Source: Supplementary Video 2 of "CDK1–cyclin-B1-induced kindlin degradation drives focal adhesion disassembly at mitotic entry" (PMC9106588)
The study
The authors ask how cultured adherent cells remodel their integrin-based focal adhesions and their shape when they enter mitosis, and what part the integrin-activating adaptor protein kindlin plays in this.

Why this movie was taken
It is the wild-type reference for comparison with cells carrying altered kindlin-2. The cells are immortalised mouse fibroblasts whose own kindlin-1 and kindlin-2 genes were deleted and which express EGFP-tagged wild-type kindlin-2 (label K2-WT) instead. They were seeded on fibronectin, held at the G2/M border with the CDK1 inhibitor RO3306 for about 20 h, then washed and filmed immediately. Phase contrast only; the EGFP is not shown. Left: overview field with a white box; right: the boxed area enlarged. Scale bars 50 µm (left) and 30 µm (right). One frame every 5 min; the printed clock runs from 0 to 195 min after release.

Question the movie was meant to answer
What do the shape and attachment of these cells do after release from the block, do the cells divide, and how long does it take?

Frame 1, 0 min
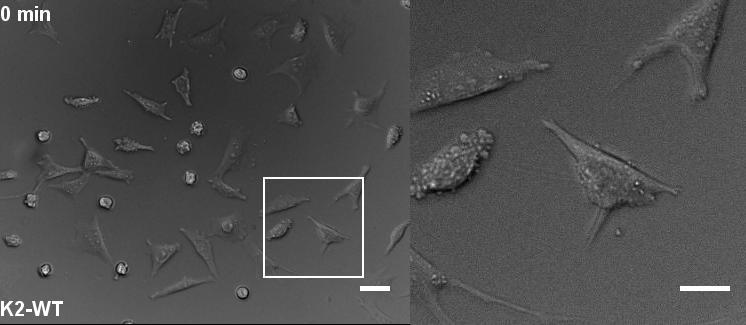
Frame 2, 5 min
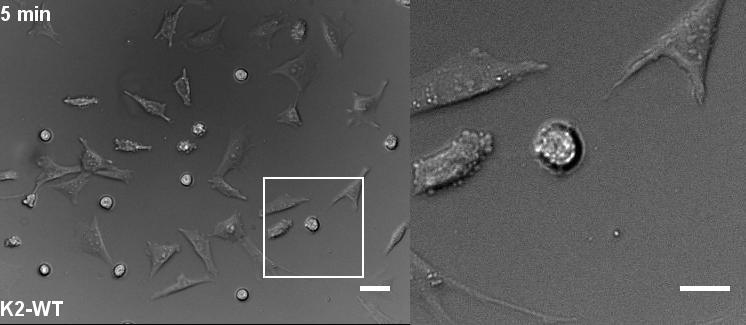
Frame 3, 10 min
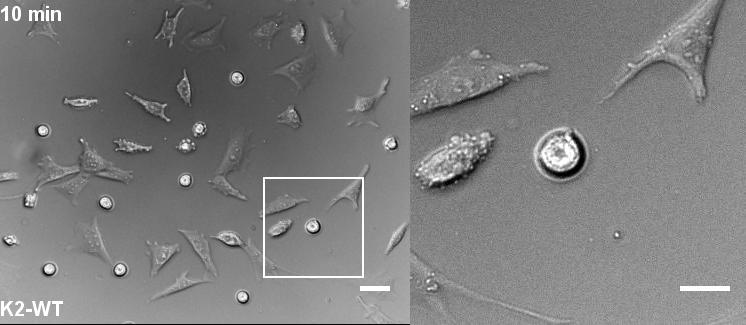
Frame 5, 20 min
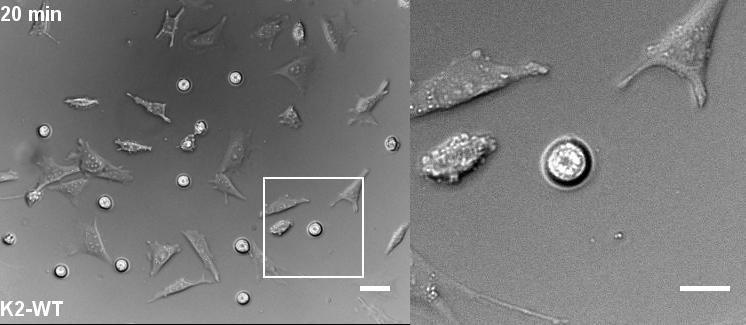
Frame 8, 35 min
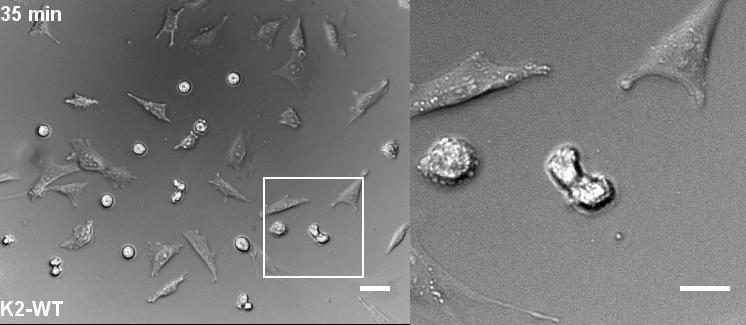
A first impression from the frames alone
The cell respreads into nearly the same three-armed footprint it had before mitosis. At 0 min the cell has three tips: toward the upper-left neighbour, toward the right, and downward. It loses them all by 5 min, shifts as a sphere, furrows at 30 min, and by 85-100 min again has three tips close to the original places, judged by eye against spread neighbours and a fixed speck on the substrate. The notes mention retraction fibres only as a general possibility and report no resolved fibre on this cell. Retraction fibres are known to guide respreading, so the inference is a memory held by unresolved fibres, residual integrin sites or matrix left on the substrate. It also suggests that release is incomplete even when the cell looks like a free sphere. This is one cell, so coincidence is possible.

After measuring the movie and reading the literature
Daughters' arms end near mother's old tips
In one mouse fibroblast out of one examined closely, two still-joined daughter cells put out arms ending near where the mother's three arms had ended, but they covered mostly different ground, and the match is no better than expected once the direction of division is allowed for.

The claim that this cell respreads into nearly its old footprint does not hold as stated. What is seen, in one cell of one measured closely, is that arm tips come back near the old tips; the area covered does not.

The fibroblast loses its three arms within five minutes of release, furrows at 30 min and respreads from about 60 min as two joined daughters, which separate at 125 min. Drift is small. At 85-100 min the tips lie 9-22 px (about 5-13 um) from the mother's, and under 2% of whole-circle rotations do as well. But cells commonly divide along their old long axis, so that control is too easy. When the axis is kept, 17-35% of controls do as well, and a mirror image fits better than the real pattern at 85-100 min. Area overlap is 0.28 against a rotated median of 0.26, with 64% of the new area outside the old.

Four other cells in the same field were outlined by hand: one clearly re-covers its outline (A), one weakly and briefly (E), two do not (B, C). None of four other movies gave a usable test.

Two things still favour a finer memory. The sphere drifts about 25 px back toward the old footprint while other spheres move in differing directions. And the right arm, read by eye, ends at 115 min about 3 px from the old tip, where a small dot persists. Similar dots lie elsewhere, so it may be dirt.

The best reading is respreading along the mother's axis, about 55%, with tip-by-tip memory about 30%. Cause is untested: phase contrast resolves no fibre, and my fibre test could not have detected one. The paper's plotted fibres reach only about 11 um, far short of the old right tip, though in other cells on micropatterns.

The source paper shows kindlin-2 and integrin along mitotic retraction fibres and other cells respreading, but no footprint measurement was found in the passages read. PMC7614879, opened at keyword passages, already states that daughters re-occupy the mother's footprint along retraction fibres, and measures shape similarity in many cells, with motility weakening it. Nothing shown here goes beyond that. This is a weak single example of known biology.

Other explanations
1. Tip-by-tip memory held by retraction fibres or adhesion remnants (the first reader's reading), about 30%. For: full-rotation test; sphere drifting back; the late right arm; the lab's own images of fibres with kindlin-2 and active beta1 integrin in HeLa cells, and about 38 fibres per WT fibroblast. Against: axis-limited control; chance area overlap; 2 of 4 other cells fail; no fibre resolved, though my line test failed its positive control and so proves nothing; plotted fibre lengths reach about 11 um, whereas the old right tip lay about 55-65 um from the sphere's edge (other cells, on micropatterns).
2. Cue left on the substrate, no tether, about 10%. For: dot at the old right tip. Against: similar dots outside the outline.
3. Guidance by the neighbour, upper-left arm only, about 5%: that arm passes the old tip and meets the neighbour by 115 min.
4. Drift, duplicated frames or crop artefact, below 1%.

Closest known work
PMC7614879 (opened at keyword passages): nearest known. It states that daughters respread along retraction fibres to re-occupy the mother's footprint, and measures similarity to mother shape by a Jaccard index that removes area, displacement and orientation; Ras-activated, more motile cells lose it. Same: return toward mother shape. Differs: many cells of another type; here one cell, with displaced area. Nothing demonstrated here is new beyond it.
PMC7521479, PMC4910015 (abstracts only): interphase axis or adhesion geometry passed to the spindle, linked to retraction fibres.
PMC10104879 (abstract only): mitotic integrins can bind matrix but not reinforce.
Reticular-adhesion and PtK2 respreading papers recalled from memory were searched for and not found: leads only.

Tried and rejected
Tip-specific memory as the leading explanation: dropped after the axis-limited control. Automatic overview masks merged neighbours or were dilated, replaced by hand polygons. Cell D dropped because a neighbour enters its footprint and the movie ends; cell F not measured. Fibre line test failed its positive control. First speck track used a wrong position, redone. HeLa masks merged. Enlarged masks after 105 min merged with a neighbour. Dot readings at the lower site after 105 min are confused by the cell itself.

